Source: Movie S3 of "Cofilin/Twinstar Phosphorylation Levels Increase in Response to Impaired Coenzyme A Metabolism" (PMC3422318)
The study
The authors lower coenzyme A in cultured Drosophila Schneider's S2 cells, by RNAi against pantothenate kinase (dPANK/Fbl, the first enzyme of its synthesis) or with an inhibitor, and examine cell shape and actin regulation. Pantethine is added in some experiments to restore coenzyme A. Human neuroblastoma cells are also studied.

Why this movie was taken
It is the control of a set of four movies. These S2 cells received control RNAi constructs; no pantethine is mentioned for this movie. They were seeded in glass-bottom dishes coated with concanavalin A, a surface used to induce flattening and spreading, and filmed live. Single grey panel, phase contrast, no fluorescent marker; inverted Zeiss confocal microscope, 63× glycerol-immersion lens. One frame every 20 s for 20 min (60 frames). No clock or scale bar is visible in the frames supplied; how long after seeding filming began is not stated.

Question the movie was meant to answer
What shape do control cells have on this surface, and how, if at all, do their edges behave over time?

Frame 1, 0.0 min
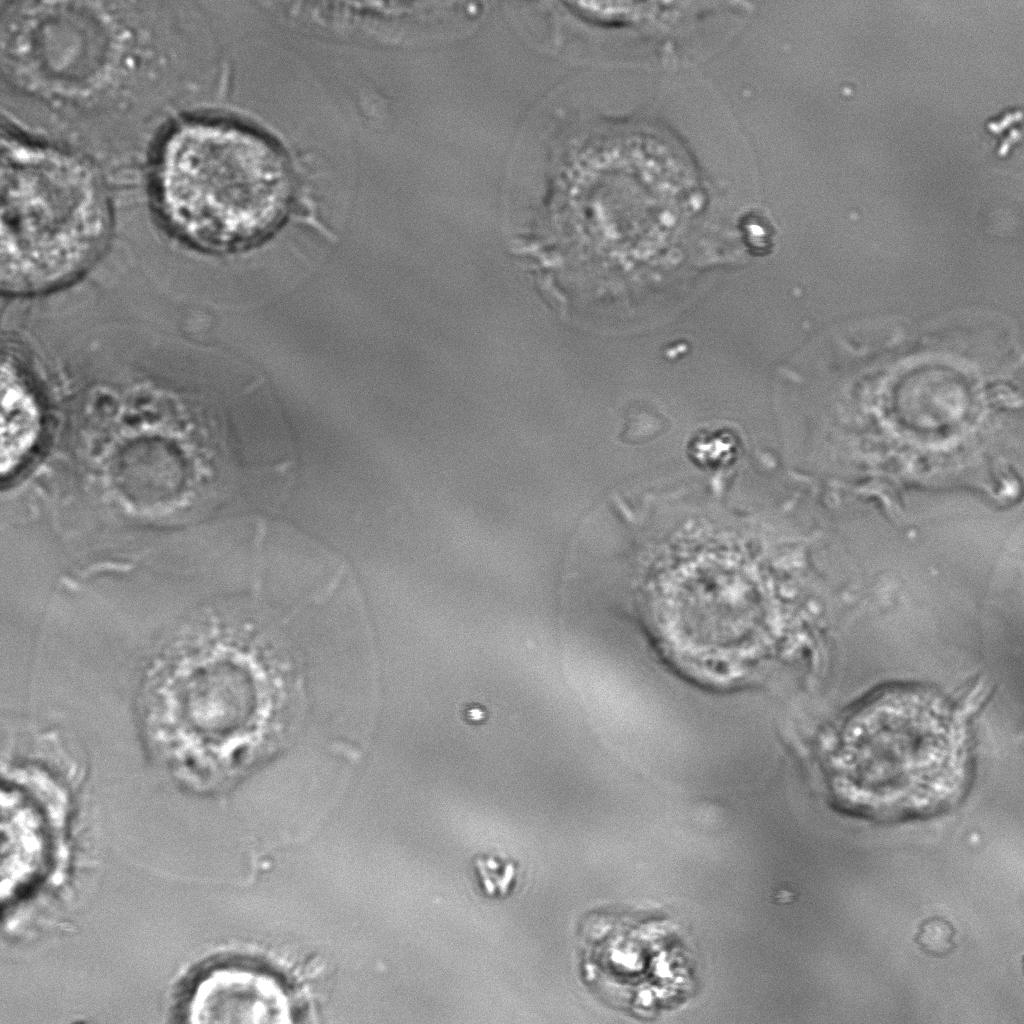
These are Drosophila S2 cells, a line of hemocyte-like character, gripping concanavalin A, a lectin that binds sugars on their surface glycoproteins. In earlier work on this substrate, S2 cells flatten into discs: Arp2/3 complex, activated by SCAR, builds branched actin at the rim, the network flows inward, and cofilin and myosin II help dismantle or contract it, while nucleus and organelles stay central. Control RNAi should leave pantothenate kinase, and so coenzyme A synthesis, intact, so this movie sets the baseline for how that actin machinery shapes and moves the edge.

Many cells are already well spread. In the cell at lower left, a round nucleus sits amid granules and vesicles, surrounded by a broad, nearly organelle-free lamella that ends in a smooth, faint arc; its low contrast indicates very thin cytoplasm. A few straight ridges in this skirt are probably ruffles, folds or actin bundles. Spreading is uneven across the population: other cells keep thick, high-contrast bodies with short spikes, although the one near the upper left also has a faint, wide skirt. A compact, very refractile cell at the bottom, without a visible lamella, may be unhealthy. One frame cannot show whether these margins are advancing, ruffling or still.

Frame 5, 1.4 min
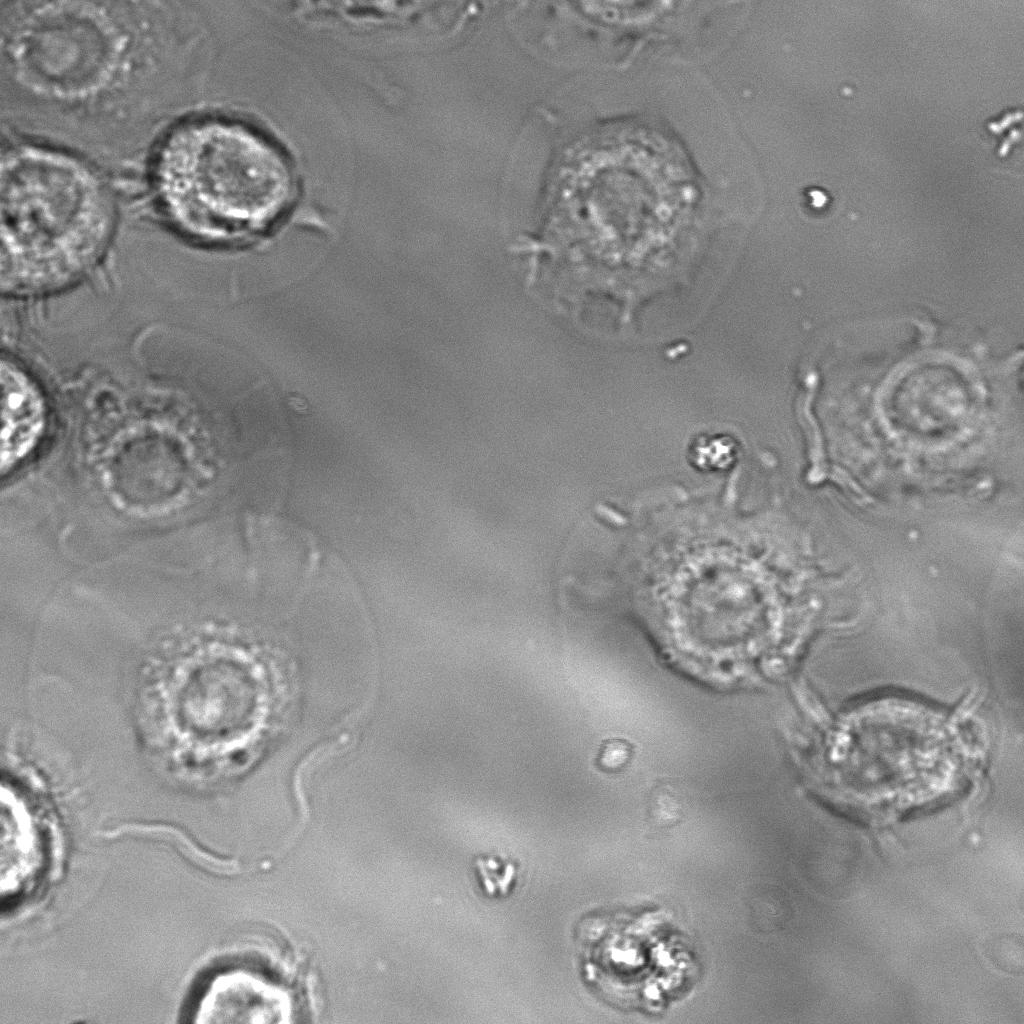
The control cells' edges are active: thin lamellae are ruffling locally while the cells stay flat and anchored. In the large disc-shaped cell at lower left, a wavy ridge on one side lengthens, then breaks up and is gone within about a minute. Meanwhile, ridges rise on the opposite margin and thicken into sinuous folds at or just inside the former edge. Similar folds appear along one side of the cell at far right and on the upper rim of the cell above the large one. The nuclei and organelle zones hardly move, so this is mostly peripheral activity rather than migration.

Probably, Arp2/3-driven actin assembly keeps pushing the membrane, and where the rim loses its grip on concanavalin A it lifts and folds back, to be drawn inward by flow and dismantled. Local contraction could also buckle the edge; without an actin marker these cannot be separated. The fast turnover identifies at least the wavy ridges as ruffles; some straighter spikes persist and may be bundled actin.

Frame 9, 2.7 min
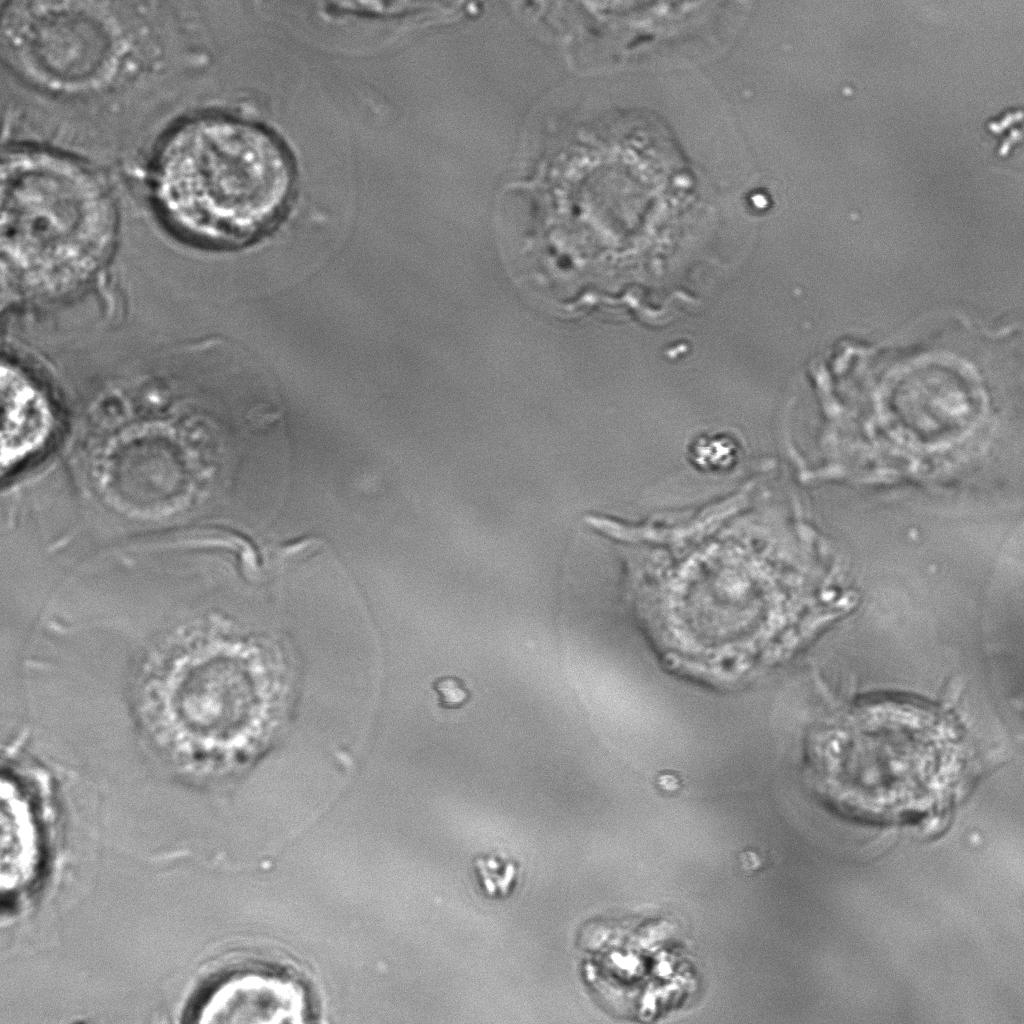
The control cells keep their spread shape while ruffling moves from one part of the rim to another, so protrusion and withdrawal seem roughly balanced. In the large disc-shaped cell, the folds on the lower margin fragment within about 20 s and are mostly gone by 2 min. A small kink then appears at the border with the cell above and lengthens into a curved ridge, though either neighbour could own it. In the far-right cell, a fold moves toward the nucleus while a thin new lamella appears outside it. That favours continued actin-driven protrusion coupled to inward flow over edge collapse alone.

The upper-middle cell may be drinking as well as ruffling. A fold on its flank curls around a dark lumen at 1.7 min, which by 2.4 min is a round, dark vacuole beside the organelles, while a scalloped fold rises on the lower rim. Nucleoli and folds look bright here, so a dark interior suggests watery content. In other cells, macropinosomes arise when ruffles close (PMC4689489); this is probably one, though sealing and uptake are not shown.

Straight spikes turn over more slowly: one beside the thick upper-left cell lasts about two minutes before fading to a stub, so any actin bundle there is probably temporary.

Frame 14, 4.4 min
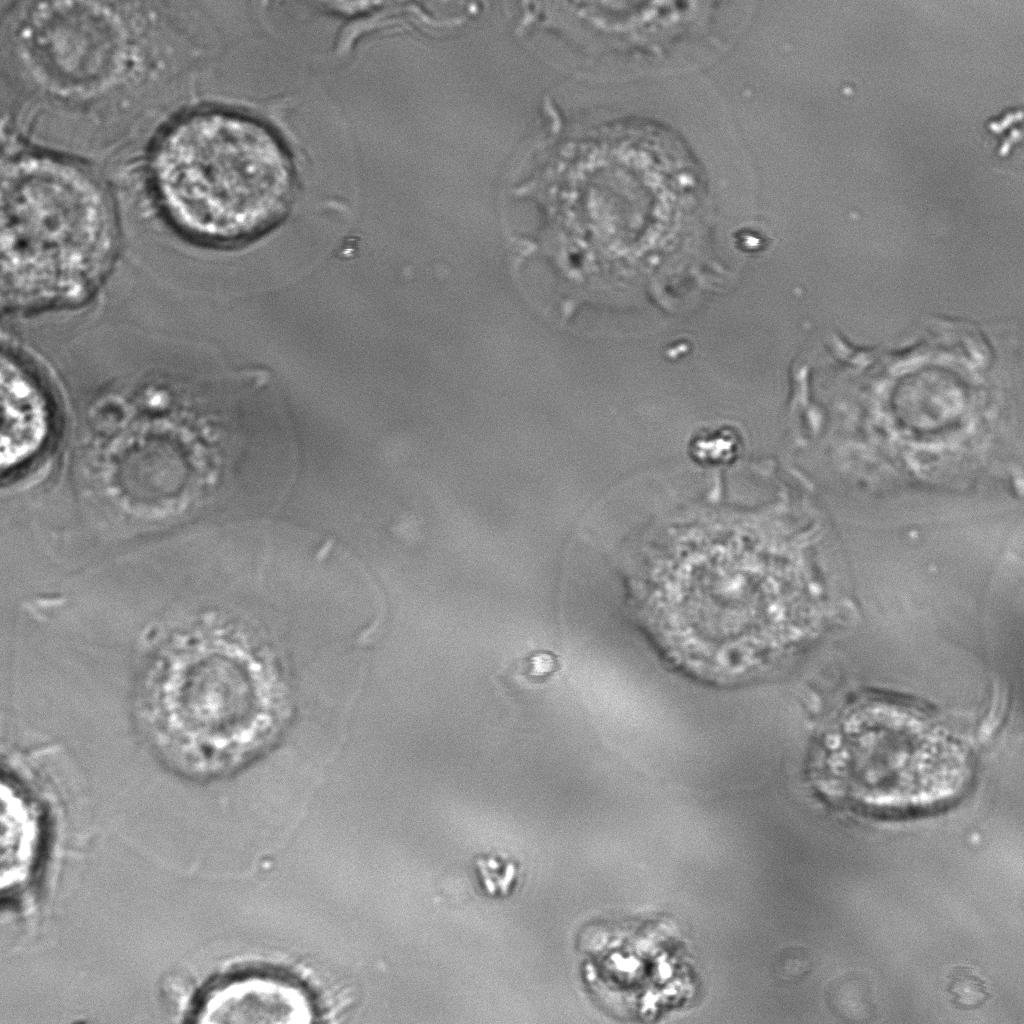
The control cells keep cycling through protrusion, folding and flattening, and ruffling can apparently pass along a margin as well as inward. In the large disc-shaped cell, the curved ridge at the neighbour's border breaks up within about 20 s. A small ring is left beneath it at 3.4 min and slides to the organelle zone, where it ends as a dark spot, perhaps a small macropinosome. A fold then rises on the side facing open substrate and appears farther along that rim in successive frames; the edge behind it now sits slightly inward. On the lower margin a short fold meanwhile creeps the other way, toward the thick neighbour. This suggests lateral waves of lifting, perhaps from actin assembly spreading along the cortex, although separate ruffles firing in sequence would look similar.

The far-right cell's new lamella ruffles in turn, supporting repeated cycles. The upper-middle cell keeps its dark vacuole; its scalloped fold breaks into short radial ridges, one of which curls around a second dark lumen by 4.4 min, while the thin margin beyond creeps outward, so folding need not mean retraction. The centre-right cell loses its tall folds and angular outline, leaving a rounder organelle zone inside a smooth skirt. Its angularity was therefore transient, probably relieved as folded membrane and actin were flattened or dismantled.

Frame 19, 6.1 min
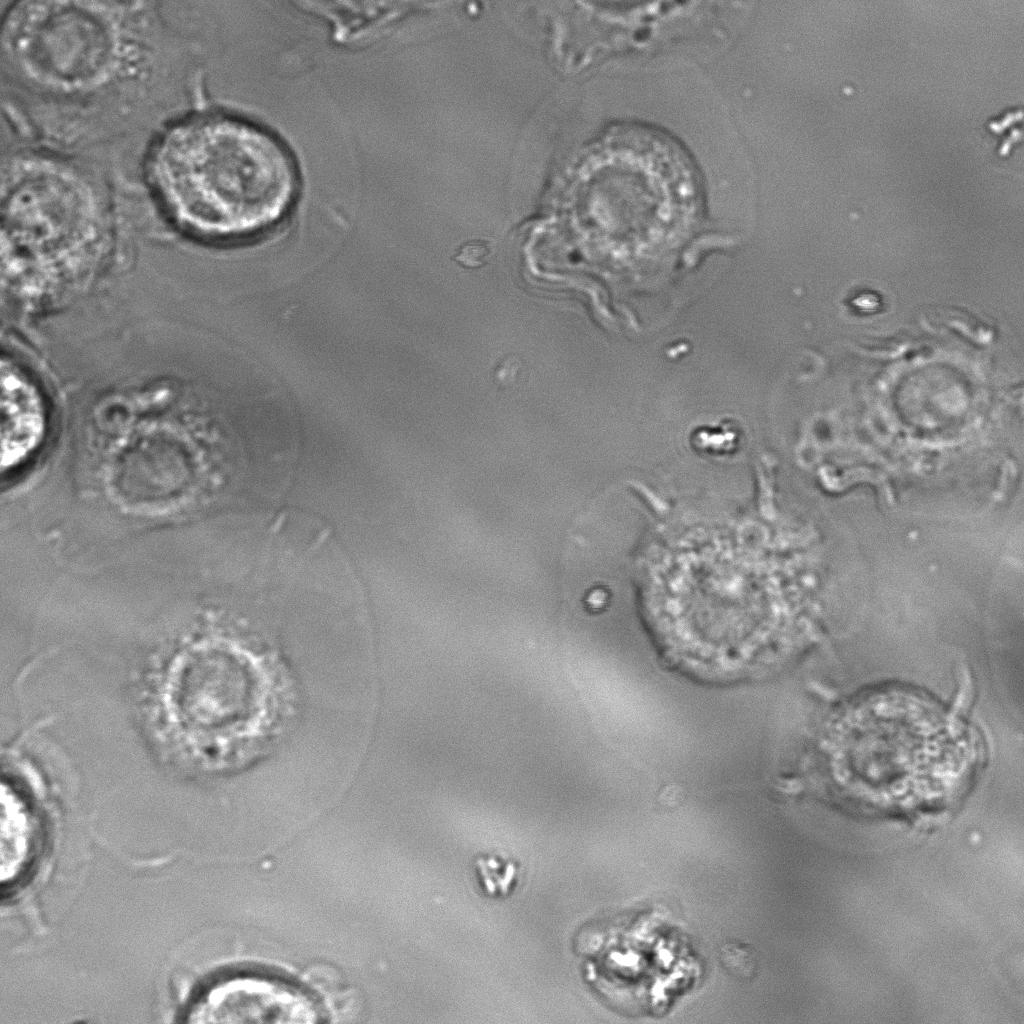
Ruffling is now travelling around the cells' rims, which strengthens the case for lateral waves. In the upper-middle cell, a fold on the upper flank appears successively on the side and then the lower margin, where by 6.1 min it forms one long sinuous ridge; the margin it left is smooth and flat. The far-right cell does much the same: its side fold gives way to one at the lower corner, and a thin lamella reappears where it had been. Probably actin assembly spreads along the cortex, leaving a recovering zone that re-adheres. Round vacuoles beside that corner fold could be macropinosomes, but closure is not seen.

The large disc loses its travelling fold by 5.4 min and its dented edge re-extends into a smooth arc, so that withdrawal was reversible. The thick cell at the left edge loses its dark, steep rim, suggesting it is flattening. Its neighbour keeps its rim, so focus alone is unlikely; that neighbour's spikes gather into one point at 5.4 min, which then shrinks back.

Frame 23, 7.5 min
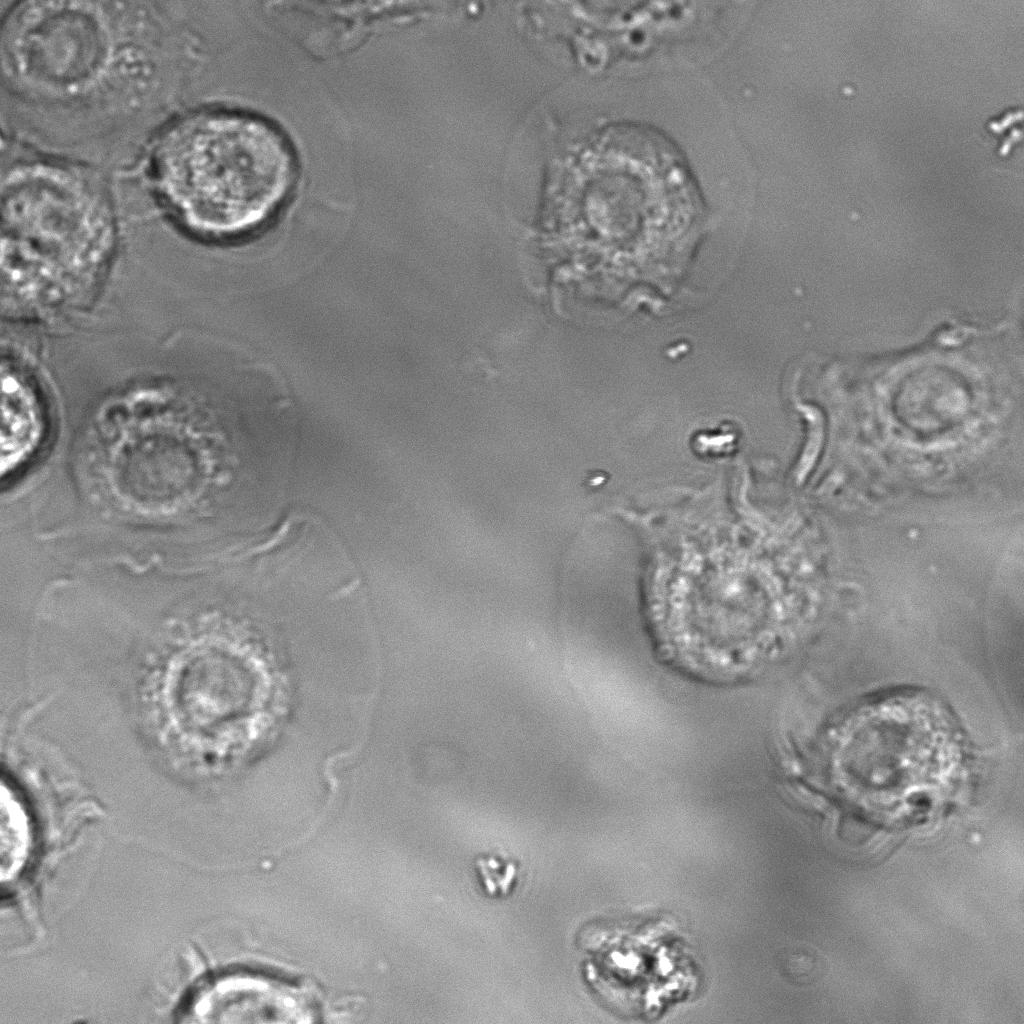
The control cells' rims are re-firing: margins that had flattened fold again while the cells keep their spread shape. In the far-right cell, the lower-corner fold shortens and then breaks up over about 40 s. A new fold then rises higher on the same side, lengthens down the flank by 7.1 min and thickens, with a thin lamella outside it. This looks like a second wave behind the first, as expected if actin assembly recovers after a refractory period. The large disc shows both travel and local ignition: a short fold on its lower margin moves steadily toward the thick neighbour and reaches it by about 7 min, whereas the open-facing rim folds in place around 7.5 min.

The upper-middle cell's long ridge fragments and largely flattens, leaving small folds inside a continuous thin margin, while its organelle zone becomes more angular. Its first dark vacuole fades from about 6.8 min after some five minutes, perhaps by shrinking or fusing, or by leaving focus. The cell above the disc puckers slightly again along its upper rim; ridges at their shared border could belong to either. The thick upper-left cell loses its top spike by 6.8 min and shows processes facing its neighbour instead.

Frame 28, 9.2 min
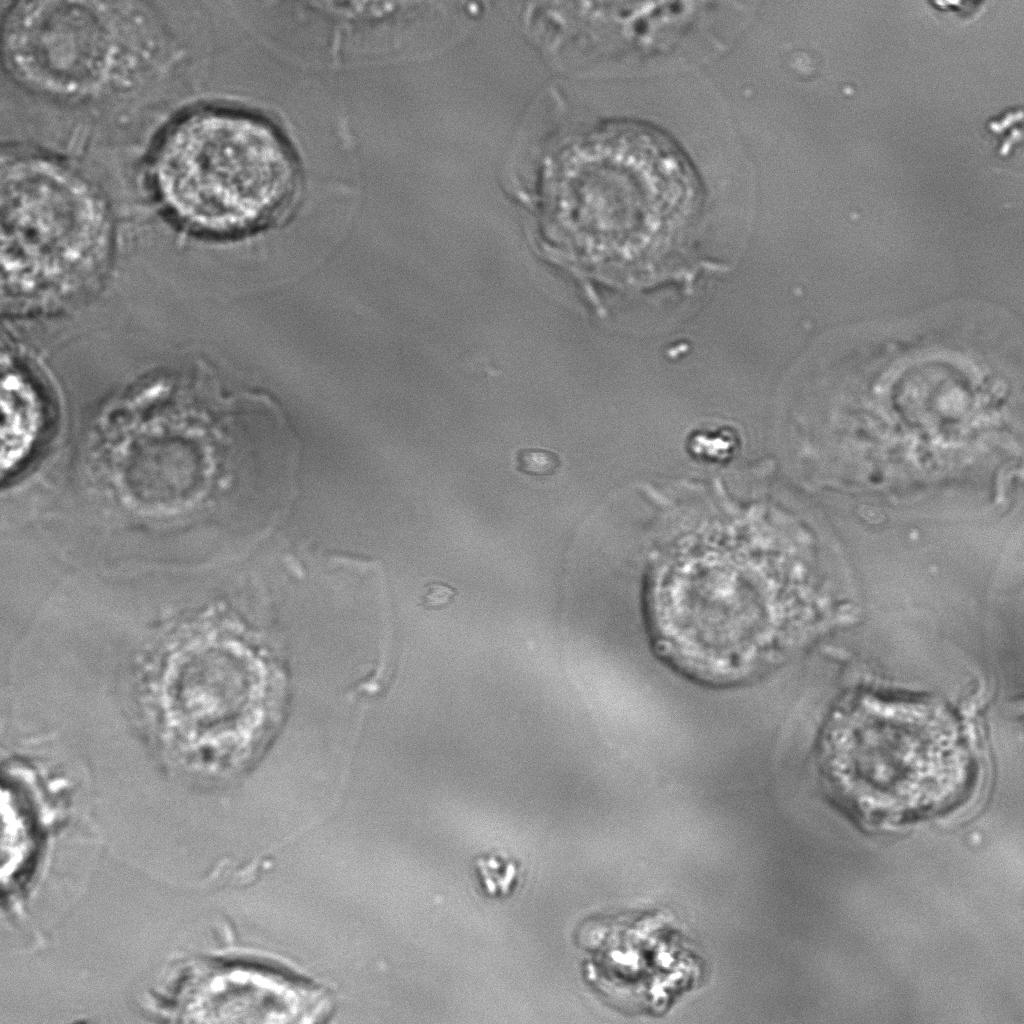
The control cells' ruffle cycle now includes travel in both directions around a rim. In the large disc, ridges along the border with its neighbour join into one long fold by 8.5 min, which then vanishes on one side and continues around the open-facing flank. The fold already on that flank divides: its upper part contracts toward the border fold and by 9.2 min is a short kink nearly meeting it, while its lower end runs down and around onto the lower margin. Continuity with the disc's rim suggests that at least this border fold is the disc's own. Colliding excitable waves would be expected to extinguish each other; whether these do is not yet clear.

The cell above shows the inward route instead: its rim fold sharpens, then slides toward the organelles over about a minute and fades, consistent with inward actin flow.

The far-right cell's thick fold shrinks toward its lower corner, and by 8.8 min a broad, smooth lamella replaces it, so recovery takes a minute or less, probably by renewed actin-driven spreading and re-adhesion. Dark round vacuoles appear just behind that corner fold by 8.1 to 8.5 min, perhaps fluid trapped as it collapsed. The upper-middle cell's folds persist longer, so turnover varies between cells.

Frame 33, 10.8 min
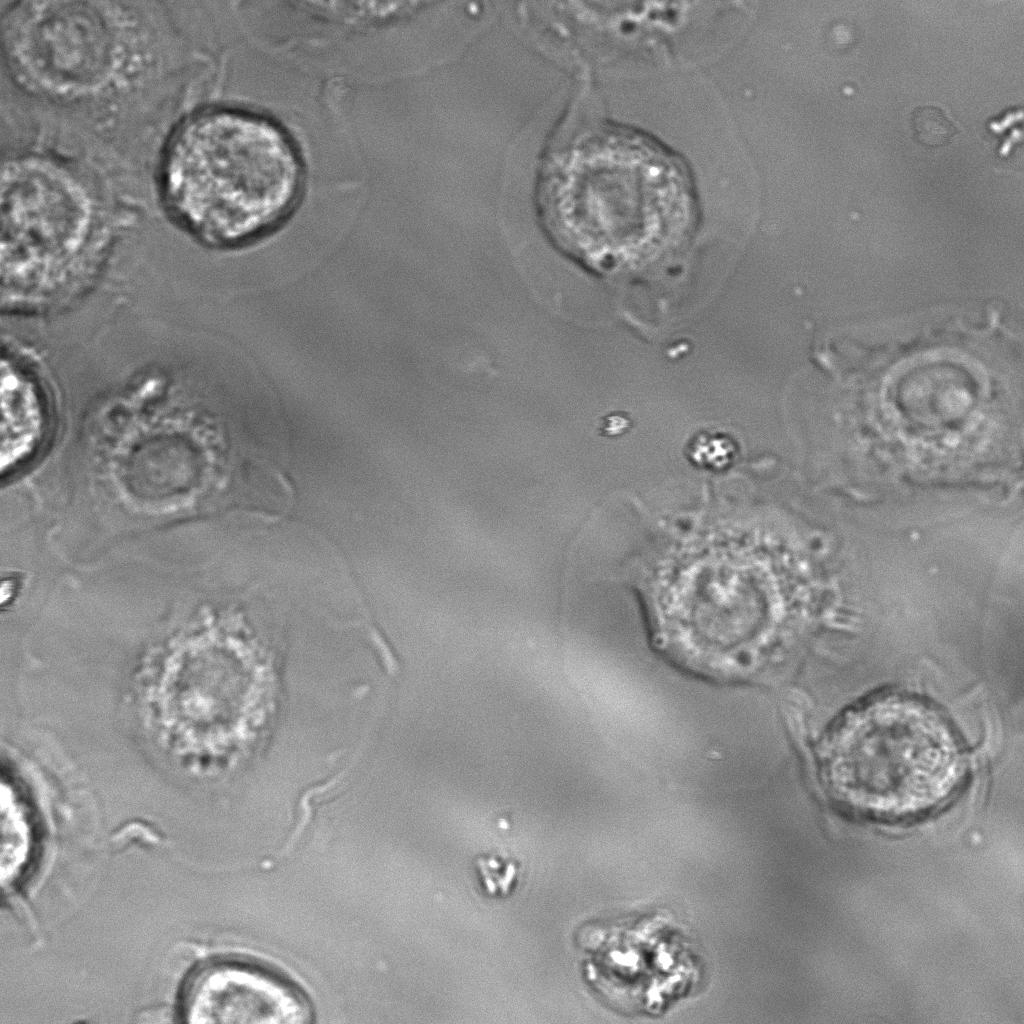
The large disc now answers the collision question: its converging folds join into one ridge by 9.5 min, draw the edge inward as a hooked fold at 9.8 min, then shrink without passing through each other. The flank re-extends into a smooth arc, leaving a straight ridge. This fits mutual extinction of excitable actin waves, although loss of adhesion or local contraction could end a fold too. The other half of the flank fold keeps travelling along the lower margin, frame by frame, and swells against the thick neighbour by 10.5 min; a new fold then rises on the opposite side.

The cell above carries a fold down its flank to its lower corner, leaving a smooth upper margin. The far-right cell fires again: its flat flank rises into one long fold by 9.8 min, bows inward, then breaks up by 10.5 min.

The upper-middle cell's ridges do turn over. At the bases of two lower folds, dark slots at 9.5 min round up into vacuoles by 10.2 to 10.5 min as the folds clear, which suggests that trapped fluid is being pinched off, though sealing itself is not resolved. A tapered process toward the neighbour above draws its organelle zone into a teardrop, suggesting tension, yet its lamella stays spread.

